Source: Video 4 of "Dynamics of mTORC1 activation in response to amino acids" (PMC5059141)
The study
The authors film RAPTOR, a subunit of the amino acid-responsive kinase complex mTORC1, in living human cells that are starved and then given amino acids or a leucine-based compound.

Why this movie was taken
To follow RAPTOR, lysosomes and the compound together in the same cells. The cells are near-haploid human HAP-1 cells with GFP added to the endogenous RAPTOR gene, transfected with mRFP-LAMP2 (lysosome marker). They were starved of amino acids and growth factors, imaged for 5 min, then given on stage a cell-permeant di-leucine methyl ester carrying the small fluorophore Mant; the matching figure legend adds non-essential amino acids, growth factors and arginine. Top row: RAPTOR (green), LAMP-2 (red), analogue (cyan). Bottom row, judged from the colours: RAPTOR + LAMP-2, all three, LAMP-2 + analogue. Widefield imaging, one image per 10 s according to the figure legend; the printed clock runs from 0 to 19 min. It is unsure whether 0 is the start of filming or the addition. No scale bar.

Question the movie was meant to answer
Where do the analogue and RAPTOR signals lie relative to the LAMP-2 marker over time, and does either distribution change after the addition?

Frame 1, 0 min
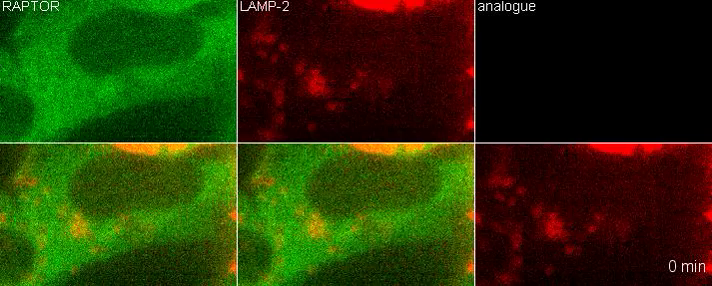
These HAP-1 cells are probably in the starved, low-mTORC1 state, with RAPTOR mostly free in the cytosol. RAPTOR is the mTORC1 subunit that brings substrates to the kinase and docks on Rag GTPases at the lysosome. Work in other cells shows that amino acids switch the Rags to their RAPTOR-binding form, drawing mTORC1 to the lysosomal membrane, where growth factor-activated Rheb turns the kinase on; starvation reverses the docking [PMC10212514].

Here RAPTOR fills the cytoplasm diffusely and is largely excluded from the oval nucleus, with no sharp puncta. LAMP-2 marks lysosomes scattered through the cytoplasm and clustered beside the nucleus. Their mixed signal in the merge needs no recruitment, since widefield light overlays cytosolic RAPTOR on every lysosome; a small docked pool could be hidden. The very strong LAMP-2 signal at the upper edge may come from a cell expressing more of the transfected marker.

The analogue channel is blank, without even a trace of cell autofluorescence. The compound may not have been added or accumulated yet, but the channel may also not have been recorded yet, so the blank is weak evidence that the cells lack it. The experiment asks whether this permeant leucine ester, whose unlabelled relative is known to concentrate in lysosomes, gathers there, and whether RAPTOR follows during refeeding.

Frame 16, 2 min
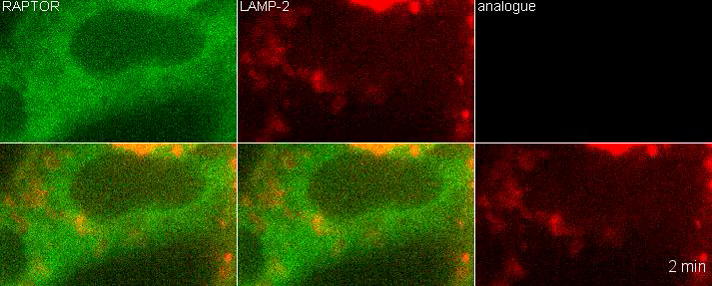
RAPTOR stays undocked while the lysosomes beneath it keep moving. It remains spread through the cytosol and low in the nucleus, and no puncta form where LAMP-2 vesicles gather, as expected if starvation still holds the Rags in their non-binding state. Its slight, general dimming looks more like bleaching than relocation, which should brighten lysosomes as the cytosol fades.

The LAMP-2 lysosomes reshuffle within tens of seconds: the cluster beside the nucleus stretches, loosens into separate vesicles, then a compact group reappears there, while others gather and spread further out in the cytoplasm. In other cells, dynein and kinesin drive such movements along microtubules; drift through focus may add to them here. There is no clear net shift toward or away from the nucleus.

The analogue channel is still blank. This would fit the 5-minute pre-addition baseline if the clock starts with filming, but slow accumulation after addition, or a channel not yet recorded, remains possible.

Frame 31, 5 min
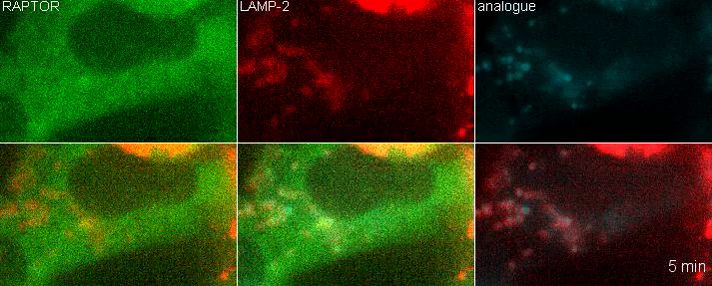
The cells now hold the leucine ester, and much of it is already in lysosomes. Its signal appears between one exposure and the next, late in minute 4, all at once across the cell: bright puncta that mostly match LAMP-2 vesicles beside the nucleus and further out, over a faint cytoplasmic haze. It then keeps rising into minute 5. Probably the ester crosses membranes uncharged, then lysosomal hydrolysis or protonation traps it.

Sorting into lysosomes within about 10 seconds would be remarkably fast, and the channel was blank before. More likely the cells had begun loading before this channel was recorded or displayed, or autofluorescence contributes to the first image. The continuing rise is therefore better evidence of uptake than the sudden start, and it fits addition near the end of the baseline.

A few analogue spots lie beside LAMP-2 vesicles rather than on them. Lysosomes are still regrouping, so movement between exposures could separate the signals, though other compartments are possible.

RAPTOR has not followed: it remains diffuse and low in the nucleus, with no lasting puncta. Detectable compound thus precedes any visible docking, perhaps because leucine release and Rag switching take longer.

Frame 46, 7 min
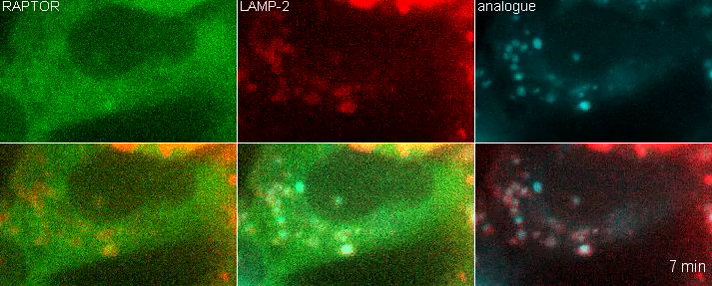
The lysosomes keep loading the leucine ester, and RAPTOR begins to meet one of them. Over about two minutes the analogue puncta brighten by roughly half, while the cytoplasmic haze climbs at least as steeply, so the compound is still entering the whole cell as product builds up inside vesicles. One LAMP-2 vesicle below the nucleus becomes the brightest, its analogue about doubling; LAMP-2 briefly looks like a ring around its analogue, consistent with membrane enclosing a filled lumen.

A faint RAPTOR spot appears on that vesicle near minute 6, about a minute after the analogue, and is found with it again and again as it moves through minute 7. This could be early Rag-dependent docking, but Mant bleed-through or autofluorescence could mimic it in the most heavily loaded vesicle. Other LAMP-2 vesicles holding analogue show no RAPTOR above the cytosolic background, so broad recruitment has not occurred.

One analogue-rich body beside the nucleus stays LAMP-2-poor through most of this interval, so movement between exposures, suggested earlier, does not explain it. It may be a lysosome with little transfected marker, an endosome or a lipid droplet.

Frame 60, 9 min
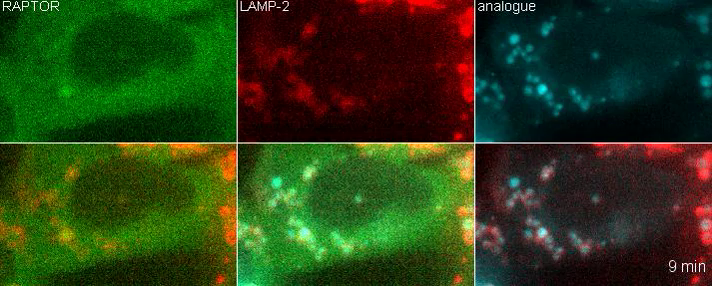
The first visible RAPTOR docking is probably holding, but only on one lysosome. The heavily loaded LAMP-2 vesicle below the nucleus moves along the cytoplasm toward the main lysosome group, and the RAPTOR spot, indistinct at first, travels with it and is clearer by minute 9. Moving with the vesicle rules out fixed background or noise.

Bleed-through from Mant now looks less likely as the whole explanation: the LAMP-2-poor body is nearly as strongly loaded with analogue, yet shows almost no RAPTOR signal. Autofluorescent lysosomal contents remain possible. If this is docking, released leucine and the added amino acids may have switched enough Rags there to hold mTORC1.

Many neighbouring lysosomes contain analogue without clear RAPTOR puncta, and the cytosolic pool remains large, so loading alone does not predict visible recruitment; weak docking could be lost in widefield haze. The lysosomes are still accumulating the analogue, with puncta brightening by a further third or so, somewhat more slowly than before, so entry has not yet come into balance with loss.

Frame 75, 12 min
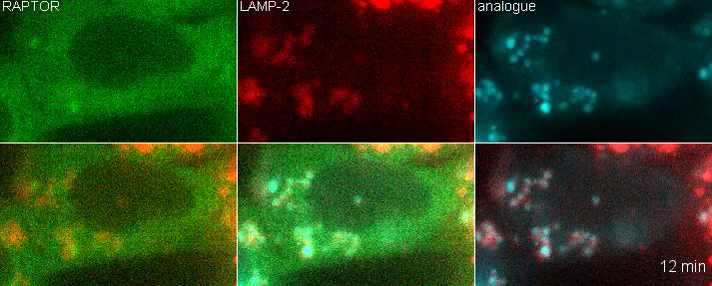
The lysosomal RAPTOR spot persists and strengthens, and a second compartment begins to show one. The spot follows the heavily loaded LAMP-2 vesicle below the nucleus, flickering from frame to frame but brighter on average than at minute 9 and still distinct at minute 12, while the vesicle's analogue stays level and cytosolic RAPTOR slowly bleaches. If this is docking, mTORC1 is held here rather than released; this study reports that docking driven by amino acids alone is transient.

A RAPTOR spot also emerges over the LAMP-2-poor body, clear by minute 12, although its analogue is about what it was when it showed almost none. A fixed leak of Mant light cannot easily explain a spot that grows without more analogue. Either this body, too, recruits mTORC1, or its contents are becoming autofluorescent.

The ester is retained: puncta stay bright with little further gain, consistent with uptake near balance with loss. Lysosomes stay mobile, and several draw together around the bright vesicle. The LAMP-2-poor body moves away from its neighbours and returns without visibly merging or gaining LAMP-2, so it remains a separate compartment.

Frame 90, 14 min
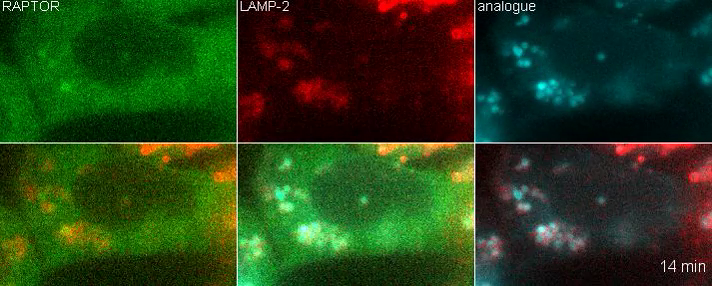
RAPTOR signal now marks several vesicles instead of one. The LAMP-2 vesicle below the nucleus keeps the strongest spot through minute 14 as it travels, and that spot holds its strength while the vesicle's analogue slips somewhat, fitting docking there better than simple bleed-through, though autofluorescent contents remain possible.

The LAMP-2-poor body carries a weaker but now steady RAPTOR spot. From about minute 13 a LAMP-2-positive vesicle close beside it shows one too, fainter still, in frame after frame. Probably more lysosomes are reaching the level of Rag switching needed to hold visible mTORC1, but the rise is small and most neighbours with analogue still show none.

A vesicle overlying or underlying the nucleus shows analogue with faint LAMP-2 and RAPTOR-channel signals. RAPTOR's low nuclear background makes such a weak spot easier to see, so similar amounts could be hidden on lysosomes within the cytosolic haze.

Lysosomes below the nucleus string out, then pack into one cluster without broad RAPTOR enrichment. They retain the analogue, with little net change.

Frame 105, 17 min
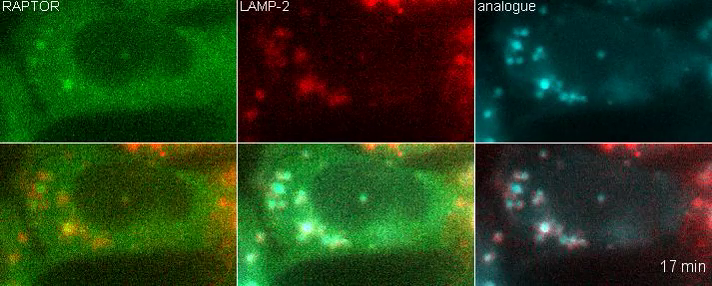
RAPTOR-channel spots persist on several vesicles, and visible recruitment stays sparse. The LAMP-2 vesicle below the nucleus keeps its spot throughout, among its strongest so far, and it stands out clearly at minute 17. The same vesicle's analogue dips and recovers over this period while the RAPTOR spot does not follow those swings, which argues against simple Mant leakage; movement through focus probably adds to both.

The LAMP-2-poor body's spot fluctuates and at minute 17 is about as bright as the main one. A fainter spot also appears on a LAMP-2-positive vesicle near it. The vesicle over or under the nucleus keeps a weak spot that has risen slightly while its analogue has fallen slightly. RAPTOR signal growing without extra analogue in all three places fits gradual docking, but their contents could also be changing their fluorescence together.

The packed lysosomes below the nucleus loosen into a string, while those beside it regroup, consistent with continuing microtubule transport. They hold their analogue through this movement. The other LAMP-2 vesicles gain only a trace of RAPTOR signal on average, and most RAPTOR remains cytosolic, so retained compound alone does not produce broad, visible recruitment.

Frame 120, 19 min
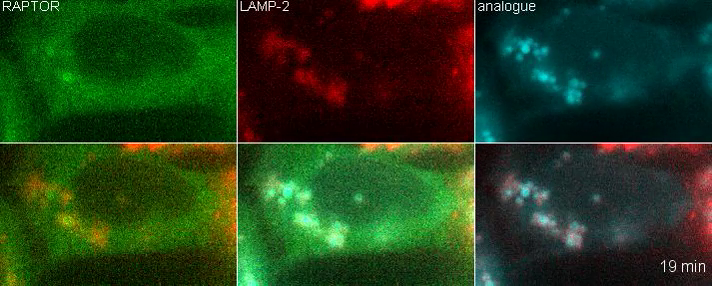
The cell ends the recording with its lysosomes still holding the leucine ester and most RAPTOR still cytosolic. About 15 minutes after the compound appeared, one LAMP-2 vesicle below the nucleus keeps its RAPTOR spot, which fluctuates but is distinct at minute 19. Its analogue has lost its lead over its neighbours. The lysosomes further along the string, which pack into a tight, analogue-rich cluster, show at most a RAPTOR spot half as strong. This mismatch again favours real docking over simple Mant leakage, though autofluorescent contents remain possible.

The LAMP-2-poor body keeps its weaker RAPTOR-channel spot as lysosomes gather around it, still without clearly gaining LAMP-2. The vesicle over or under the nucleus keeps a faint RAPTOR signal that wavers with little change in its analogue; it is well above the nuclear background but too weak to establish docking.

Overall, the analogue moves into mostly LAMP-2-positive compartments and stays there, while RAPTOR visibly follows to a few. There is no sign that the docked-looking spots are being released by the end. Docking hidden by cytosolic haze, and kinase activity itself, remain unmeasured here.

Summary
Starved HAP-1 cells hold mTORC1 largely off their lysosomes. In other cells, amino acids switch Rag GTPases on the lysosomal membrane so that they bind RAPTOR and bring mTORC1 to its activator, Rheb [PMC10212514]. From 0 to about 4 min, RAPTOR stays diffuse in the cytosol and low in the nucleus, while LAMP-2 lysosomes move and regroup. Late in minute 4 the leucine ester appears between two exposures in vesicles, mostly LAMP-2-positive; the channel was blank before, so the true start of loading is unknown. It accumulates until about 10 to 11 min and then levels off, probably because hydrolysis or protonation traps it. From about 6 min, one heavily loaded lysosome below the nucleus gains a RAPTOR spot, which travels with it, strengthens until about 15 min and persists to 19 min. From about 12 min, a LAMP-2-poor body and then at least one more LAMP-2 vesicle show weaker spots. Most RAPTOR remains cytosolic. Lysosomes string out and pack together without losing the compound. The system therefore shows rapid lysosomal loading, followed by sparse, slowly growing and sustained apparent docking. Kinase activity was not measured.

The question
Partly. The analogue's answer is clear after it appears: it lies mainly on LAMP-2 vesicles at 5 min, and is brighter and retained there at 9, 14 and 19 min, with at least one LAMP-2-poor exception. Its absence at 0 min is uncertain, because the blank channel may not have been recorded. RAPTOR's answer is weaker. It is diffuse at 0 and 5 min; at 9 min one spot overlaps a LAMP-2, analogue-containing vesicle, and by 14 to 19 min that spot is stronger and a few fainter ones accompany it. These spots grow while their analogue is level or falling, so a fixed Mant leak does not explain them, but autofluorescence or changing dye is not excluded, and widefield haze could hide weak docking. This fits limited recruitment after addition. The addition time is inferred, and one field without an unstimulated control cannot show that the analogue caused it. In the study's companion movies, cells given no amino acids gain almost no RAPTOR puncta, while amino acids alone produce many that peak within minutes and largely fade by about 20 min; the response here looks sparser and longer-lasting.

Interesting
1. Neighbouring lysosomes load the analogue, but only a few gain visible RAPTOR, one of them far more than the rest. Lysosomes may differ in Rag–Ragulator content or leucine release. Confidence is moderate for the difference, low for the cause. Test with tagged Rags, confocal imaging and a Mant-only control in cells without GFP.

2. One analogue-rich body stays LAMP-2-poor from about 6 to 19 min, without visibly merging with its neighbours, and its RAPTOR-channel signal rises several-fold between about 9 and 13 min at steady analogue. It could be a lysosome with little transfected marker that docks mTORC1, an endosome or a lipid droplet. Confidence is fairly high that it is distinct, low on identity. Test with endogenous LAMP1, endosome and lipid-droplet markers.

3. Lysosomes keep the analogue for about 15 min, while a haze of it over the cell body also rises. Unlabelled di-leucine methyl ester can release lysosomal enzymes within minutes in other cells [PMC7224388], and such damage can inhibit mTORC1 [PMC12561182]. Retention argues against wholesale rupture, but polymerised product could stay trapped, the haze could include leaked compound, and small leaks could limit docking. Confidence is low. Test with a galectin-3 reporter, a pH sensor and cathepsin C inhibition.

